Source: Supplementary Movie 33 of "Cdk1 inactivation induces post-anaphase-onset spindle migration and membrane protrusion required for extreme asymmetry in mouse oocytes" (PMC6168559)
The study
The authors film live mouse oocytes, removed from their surrounding cells, through the first meiotic division. They ask how the position and behaviour of the spindle relate to how the cell divides and to the sizes of the two products.

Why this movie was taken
It belongs to a set of untreated oocytes (no inhibitor) compared by where the spindle lies and how it is oriented when anaphase starts. In this one the spindle is at the cortex and non-perpendicular, meaning its long axis is tilted by at least 10° from the perpendicular to the cortex. Green is the spindle (microtubules, SiR-Tubulin) and red is chromosomes (H2B-RFP), the labelling used in the companion movies and assumed here. Fluorescence is a maximum projection of a confocal stack about 50 µm deep, merged with brightfield, which shows the whole oocyte. Single panel, one frame every 5 min. The printed clock is hours:minutes relative to anaphase-onset, from -00:15 to 01:50. No scale bar is known for the movie.

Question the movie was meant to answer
When anaphase starts with a tilted spindle at the cortex, what do the spindle, chromosomes and cell outline do over time, and how does the cell divide?

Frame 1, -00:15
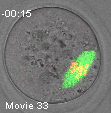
This fully grown mouse oocyte is about to complete its first meiotic division, in which paired homologous chromosomes (bivalents) separate and one set is expelled into a small polar body. Mouse oocytes lack centrioles, so the spindle's broad poles are built from acentriolar microtubule-organizing centres. In other work, actin carries the spindle to the cortex, where chromatin-dependent Ran signalling induces an actin-rich cap, and signals from the anaphase spindle guide the RhoA-driven actomyosin ring. Usually one pole faces the cortex, so cutting across the spindle midzone yields a very small cell and a large egg. The experiment asks what happens when the axis is tilted and that geometry no longer guarantees a small product.

Fifteen minutes before anaphase, the oocyte is in late metaphase I. SiR-Tubulin marks a complete barrel-shaped spindle, and H2B-RFP marks chromosomes still gathered in one band across its middle, not yet two sets. One pole lies close to the cortex, separated by a gap of about 15% of the spindle's length, while the other lies deeper in the cytoplasm. In projection the axis is about 45° from the perpendicular at the leading pole, and nearly parallel to the cortex beside the spindle's middle. The oocyte is still round, with no furrow or protrusion, so the cortex shows no visible response to the nearby chromosomes yet.

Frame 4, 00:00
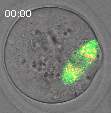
The oocyte has entered anaphase I, with the homologues now pulled into two sets. This is known to follow APC/C activation, when separase cleaves cohesin along the chromosome arms. The H2B-RFP band stays compact until -00:10, looks looser and broader at -00:05, and is two well-separated groups by 00:00, so within about five minutes the sets have parted by roughly 40% of the spindle's length. One chromosome trails slightly behind the cortical set. Each set has moved closer to its pole while the spindle lengthened only modestly, by about an eighth, so shortening of kinetochore fibres probably did most of the work. SiR-Tubulin thins between the sets, leaving the sparser midzone.

The whole spindle had already slid outward along its own axis, bringing its leading pole to the cortex. Its direction did not change, but because the cortex is curved the tilt at that pole eased from about 45° to about 35°. The cortex now responds: it bulges beside the nearer chromosomes and flattens where it faces the midzone. Chromatin-dependent Ran signalling could drive the bulge, and the flattening may be one-sided contraction preceding a furrow, but no ingression is visible yet.

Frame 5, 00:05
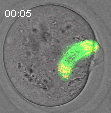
The oocyte has begun cytokinesis while chromosome segregation continues, and its tilted spindle has bent sharply. The two H2B-RFP sets are now farther apart and lie near the spindle ends, but the spindle's length along its curve has barely grown, so further movement toward the poles probably still contributes most. SiR-Tubulin now fills the previously sparse region between the sets, consistent with antiparallel microtubules bundling into a central spindle.

The earlier bulge has become a distinct protrusion, and the flattened cortex beside it has drawn inward to form a notch at its base. This supports one-sided actomyosin contraction. The concave side of the spindle faces this indentation, and its outer half now points more directly at the cortex, so furrow forces may be turning it, although cytoplasmic flow could contribute. Only a few chromosomes appear beyond the protrusion's base; most of the outer set seems still inside the oocyte, though projection makes their exact position uncertain.

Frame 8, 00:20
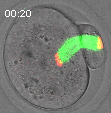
The oocyte is now dividing around the spindle midzone, with one homologue set in each compartment. The furrow is clearly asymmetric: the protrusion's base is indented first on the spindle's concave side, then slightly on the opposite side at 00:15, and by 00:20 cell borders run inward from both notches to the midzone. An actomyosin ring closing unevenly would explain this. The division also corrects the tilt: the line between the chromosome sets turns steadily by about 20° and now lies within roughly 10° of perpendicular to the plane of division, with the outer half well inside the growing protrusion. In meiosis II oocytes, furrow ingression beside the midzone together with chromosome attraction to the cortex rotates the spindle this way (PMC8448345), so a similar force balance is plausible here. The spindle straightens partly by 00:10, then by 00:20 kinks again at the new cell border, probably because the furrow pushes on its midzone.

Both H2B-RFP sets compact into plates at the very spindle ends, the outer one against the protrusion's far cortex. They separate by roughly another 40% although SiR-Tubulin's end-to-end length barely changes, so loss of polar microtubules beyond them probably accompanies midzone elongation. Dense SiR-Tubulin still bridges the cells, barely pinched at the furrow, so abscission lies ahead. The thin dark line across it is probably the furrow edge in brightfield, not a microtubule break.

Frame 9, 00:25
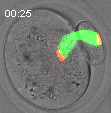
The cytokinetic ring is now squeezing the central spindle itself. SiR-Tubulin narrows to roughly three-quarters of its earlier width at the furrow while staying broad on either side, giving a bow-tie with a continuous microtubule bridge: ingression is advancing, but abscission is not complete.

Closure remains off-centre. The inward border is much longer on the spindle's concave side, so the bridge sits near the convex-side notch, which has sharpened as the polar body rounds up there. The spindle bends still further at the waist, by another 10–20°, probably because the ring pulls the midzone sideways while the two ends are held in separate cells.

Chromosome separation has largely stopped: the H2B-RFP plates are no farther apart along the spindle. The outer half has lengthened as the inner half shortened, so the constriction now lies closer to mid-spindle. The ring may be shifting toward midzone signals, or the spindle sliding outward through it.

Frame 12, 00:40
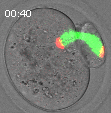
The late-anaphase spindle is sliding outward through the cytokinetic ring, and turning as it goes, while the ring slowly tightens. The SiR-Tubulin waist stays almost fixed at the cell border, while the egg's H2B-RFP plate moves toward it and the polar-body plate moves away, gliding along that cell's far cortex. Measured from the border, the inner half shortens by about a quarter and the outer half lengthens to match, so the plates are not being driven farther apart.

Both halves also swing about 20° in the same direction around the waist, with the bend preserved. The border itself does not move around the egg, so the cells are not visibly rotating; a curved, fairly stiff spindle threading through a fixed gap would turn in this way.

The waist crosses mid-spindle at about 00:30 and continues past it. This favours spindle sliding over the earlier alternative of the ring moving to midzone signals. Ring squeezing, egg cortical tension or cytoplasmic flow could push it; inner microtubule loss with outer growth would look similar, and SiR-Tubulin is patchier in the inner half.

The waist narrows only modestly, and a thick microtubule bridge remains, so abscission is not complete. Despite the initial tilt, the outer cell remains small, pressed lengthwise against the egg.

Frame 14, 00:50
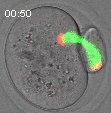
The cytokinetic ring keeps tightening slowly on the central spindle, while the outward sliding nearly stops after 00:45. SiR-Tubulin at the waist narrows steadily to roughly four-fifths of its 00:40 width, and the outer half now tapers toward it, as expected if microtubules are being gathered into a tight bundle. The bridge is still continuous, so abscission has not occurred.

The inner half keeps about the same length and the outer half gains little, but both go on swinging, by about 25° more in the same direction around the waist, preserving the bend. With little sliding left, threading through the ring explains less of this turn, which suggests a fairly stiff spindle mechanically coupling the two cells. The polar-body H2B-RFP plate leaves the outer side of the cortex for one end of its cell, aligning that half more closely with the cell's long axis. Confinement of a long spindle in a small cell, squeezed between egg and zona, probably guides this turn; uneven ring closure could add torque. The polar body also shifts slightly along the egg, too little to explain the swing by egg rotation alone.

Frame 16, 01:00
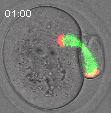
The cytokinetic ring is compacting the central spindle into a narrow midbody-like bridge. SiR-Tubulin at the waist narrows by roughly another fifth, spread over the whole ten minutes, and the egg-side half now tapers toward it as the outer half already did. Gathering from both sides fits antiparallel microtubules being bundled by a closing ring. The bridge is still continuous, so abscission has not occurred.

Both halves keep their lengths and bend, so outward sliding has stopped. They turn a further 10° or so in the same direction, but now the waist and polar body move round the egg by almost as much, about 7°. Most of this turn is therefore shared by the cells rather than made by the spindle within them. Egg and polar body rotating as a unit inside the zona would explain it; the polar body and division plane creeping along the egg's surface would look similar, and the shifting cytoplasmic granules do not decide between them.

The polar-body H2B-RFP plate broadens into a shallow crescent moulded to that cell's rounded end, probably because the long spindle half holds it against the cortex. Both sets remain compact, as expected in oocytes, which enter meiosis II without rebuilding an interphase nucleus.

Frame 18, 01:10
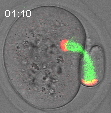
The egg and polar body keep turning together inside the zona while the ring makes a little further progress on the microtubule bridge. Over ten minutes the waist, the polar body and the egg's flattened face all shift about 10° around the egg. The outer half-spindle turns by about as much and the egg-side half by slightly more than half of it, both in the same direction. Their lengths and the sharp bend barely change, so there is no renewed sliding or anaphase elongation. Rotation of both cells as a unit remains the simplest reading, although creep of the polar body along the egg's surface is not excluded.

SiR-Tubulin narrows slightly more at the waist, mainly by 01:05, and the egg-side half tapers more evenly toward it. This fits continued bundling into a midbody. Signal in that half is also sparser near its convex edge, possibly early loss of peripheral microtubules. The bridge remains continuous, so abscission is not evident.

The polar body's free end now has a sharply rounded outline, as expected if cortical tension is rounding up an almost separate cell. Its H2B-RFP plate stays cupped against the opposite end, and both chromosome sets remain compact.

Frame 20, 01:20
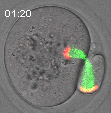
The egg and polar body continue to turn together inside the zona, and the ring keeps tightening on the bridge. The waist moves another 10° or so around the egg, and the egg's flattened face tilts with it. The outer half-spindle turns by about as much, but the egg-side half keeps nearly the same direction, so the bend grows by a few degrees. Viscous drag from the large egg cytoplasm could hold that half back, or the narrowed bridge may be becoming more flexible. The lag is small for such a short, ragged half-spindle, so it is only weak evidence against the earlier picture of a stiff coupling.

SiR-Tubulin pinches further at the waist while both halves keep their lengths. On the egg side it becomes sparser near the chromosomes but stays dense toward the bridge, consistent with peripheral microtubules disassembling while bundled midzone microtubules persist. Signal still reaches the bridge from both sides, so abscission cannot be claimed.

The polar-body H2B-RFP crescent spreads wider along its rounded cortex as that half-spindle fans out. The egg's plate curves inward toward its spindle, but remains condensed.

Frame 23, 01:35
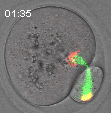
The oocyte is dismantling its anaphase spindle as the division settles into a fine midbody-like bridge. SiR-Tubulin at the waist stays narrow until 01:30, then draws out by 01:35 into a short thread on the egg side; signal is still continuous, so abscission is not shown. The egg-side half shrinks in width and slightly in length, consistent with microtubules outside the bridge bundle depolymerising.

As these microtubules thin, the egg's H2B-RFP plate loosens into an irregular cluster with a chromosome projecting from one edge. This probably reflects lost spindle constraint before a meiosis II spindle is built, not decondensation. The polar-body set does the opposite: its crescent gathers by 01:25 into a shorter, thicker block as microtubules thin on the egg-facing side, although turning of the plate in projection could contribute.

Egg and polar body turn together by another 10° or so. Both half-spindles now turn by about the same amount and end with the bend they had at 01:20, apart from a brief dip at 01:25. The small lag seen earlier therefore does not grow into free hinging, even as the bridge thins to a thread.

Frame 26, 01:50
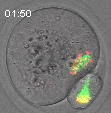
The egg is entering meiosis II: it dismantles its half of the anaphase spindle and reorganises microtubules around its chromosomes, without a visible interphase nucleus. From 01:40 the H2B-RFP plate breaks into discrete chromosomes that scatter through the SiR-Tubulin signal. By 01:50 both form an elongated mass, roughly perpendicular to the old half-spindle and parallel to the egg–polar body interface. This is probably an early meiosis II spindle, assembled by Ran-driven nucleation and motor sorting while CDK1 activity rises; chromosomes are not yet aligned. The loosening at 01:35 was probably the start of this reorganisation, as well as lost constraint.

The microtubule thread weakens by 01:45 and is undetectable on the egg side by 01:50. That fits completed or imminent abscission, but no membrane marker can confirm it. In the polar body, SiR-Tubulin thins toward the bridge and its H2B-RFP block broadens, suggesting slower disassembly. Despite the tilted start, division has produced a large egg and a small polar body.

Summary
A mouse oocyte divides unequally by combining chromosome segregation on an acentriolar spindle with actomyosin contraction near the cortex. At -00:15 the metaphase I spindle lay strongly tilted, about 45° from the perpendicular at its leading pole, close to the cortex. By 00:00 the homologues had separated, mainly by moving toward the poles, and the cortex bulged beside the nearer set. At 00:05 the cortex indented first on one side, the spindle bent sharply, and the bulge became a protrusion. By 00:20 the line between the chromosome sets had turned nearly perpendicular to the plane of division, with one plate in each compartment. The furrow then squeezed the central spindle, off-centre. From 00:25 to 00:40 the spindle appeared to slide outward through the waist, and from 00:25 to 00:50 the bent spindle swung by about 45° around it. The waist narrowed steadily to a midbody-like bridge by about 01:00. Egg and polar body then turned together. From 01:35 the egg's half-spindle disassembled, and by 01:50 its scattered chromosomes sat within a probable early meiosis II spindle, while older microtubules persisted in the polar body.

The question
In this oocyte, a cortical spindle with a strong tilt still gave a very unequal division, with one chromosome set in a large egg and the other in a small, elongated polar body whose outline is roughly an eighth of the egg's area. The tilt is clear at -00:15 and eases only to about 35° by 00:00. The one-sided cortical response, bending and outward swing from 00:00 to 00:20 put the outer set in the protrusion, and 00:50 to 01:50 show the small product being retained. Companion recordings suggest why the swing matters: an oocyte with a nearly perpendicular spindle made a polar body of similar relative size, one with a spindle parallel to the cortex also furrowed from one side but did not swing outward and was cut into two large lobes, and one with a central spindle split almost equally. Similar rotation in meiosis II depends on furrow ingression and cortical attraction of chromosomes (PMC8448345). The movie answers clearly what happened, but only partly how. Actomyosin and membrane are unlabelled, so contractile force and abscission are inferred. One projected oocyte cannot give exact tilt or volumes, or show whether tilt changes polar-body size.

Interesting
First, between 00:25 and 00:40 the outer half-spindle lengthened as the inner half shortened, and the bent spindle turned as it went. It may thread through the ring like a curved rod, perhaps helping to clear the polar-body chromosomes from the division plane. Confidence is moderate, since unequal microtubule growth and loss could look alike. Photoactivated tubulin marks, imaged with labelled myosin, would separate these.

Second, the bridge and polar body moved round the egg by about 40° after 00:50, with the outer half-spindle keeping pace and the egg-side half lagging slightly. The movement is fairly certain. Whether both cells rotated as a unit inside the zona or the polar body crept along the egg's surface is not, because cytoplasmic granules do not settle it. Surface beads, zona removal and laser cutting of the bridge would test this.

Third, the egg reorganised its microtubules by 01:50 while the polar body kept a tapered remnant of the old half-spindle. The sister cells may differ in CDK1 activity or microtubule regulators. The difference is clear, the cause uncertain. A CDK1 sensor in both cells and longer imaging would test this and confirm the meiosis II spindle.

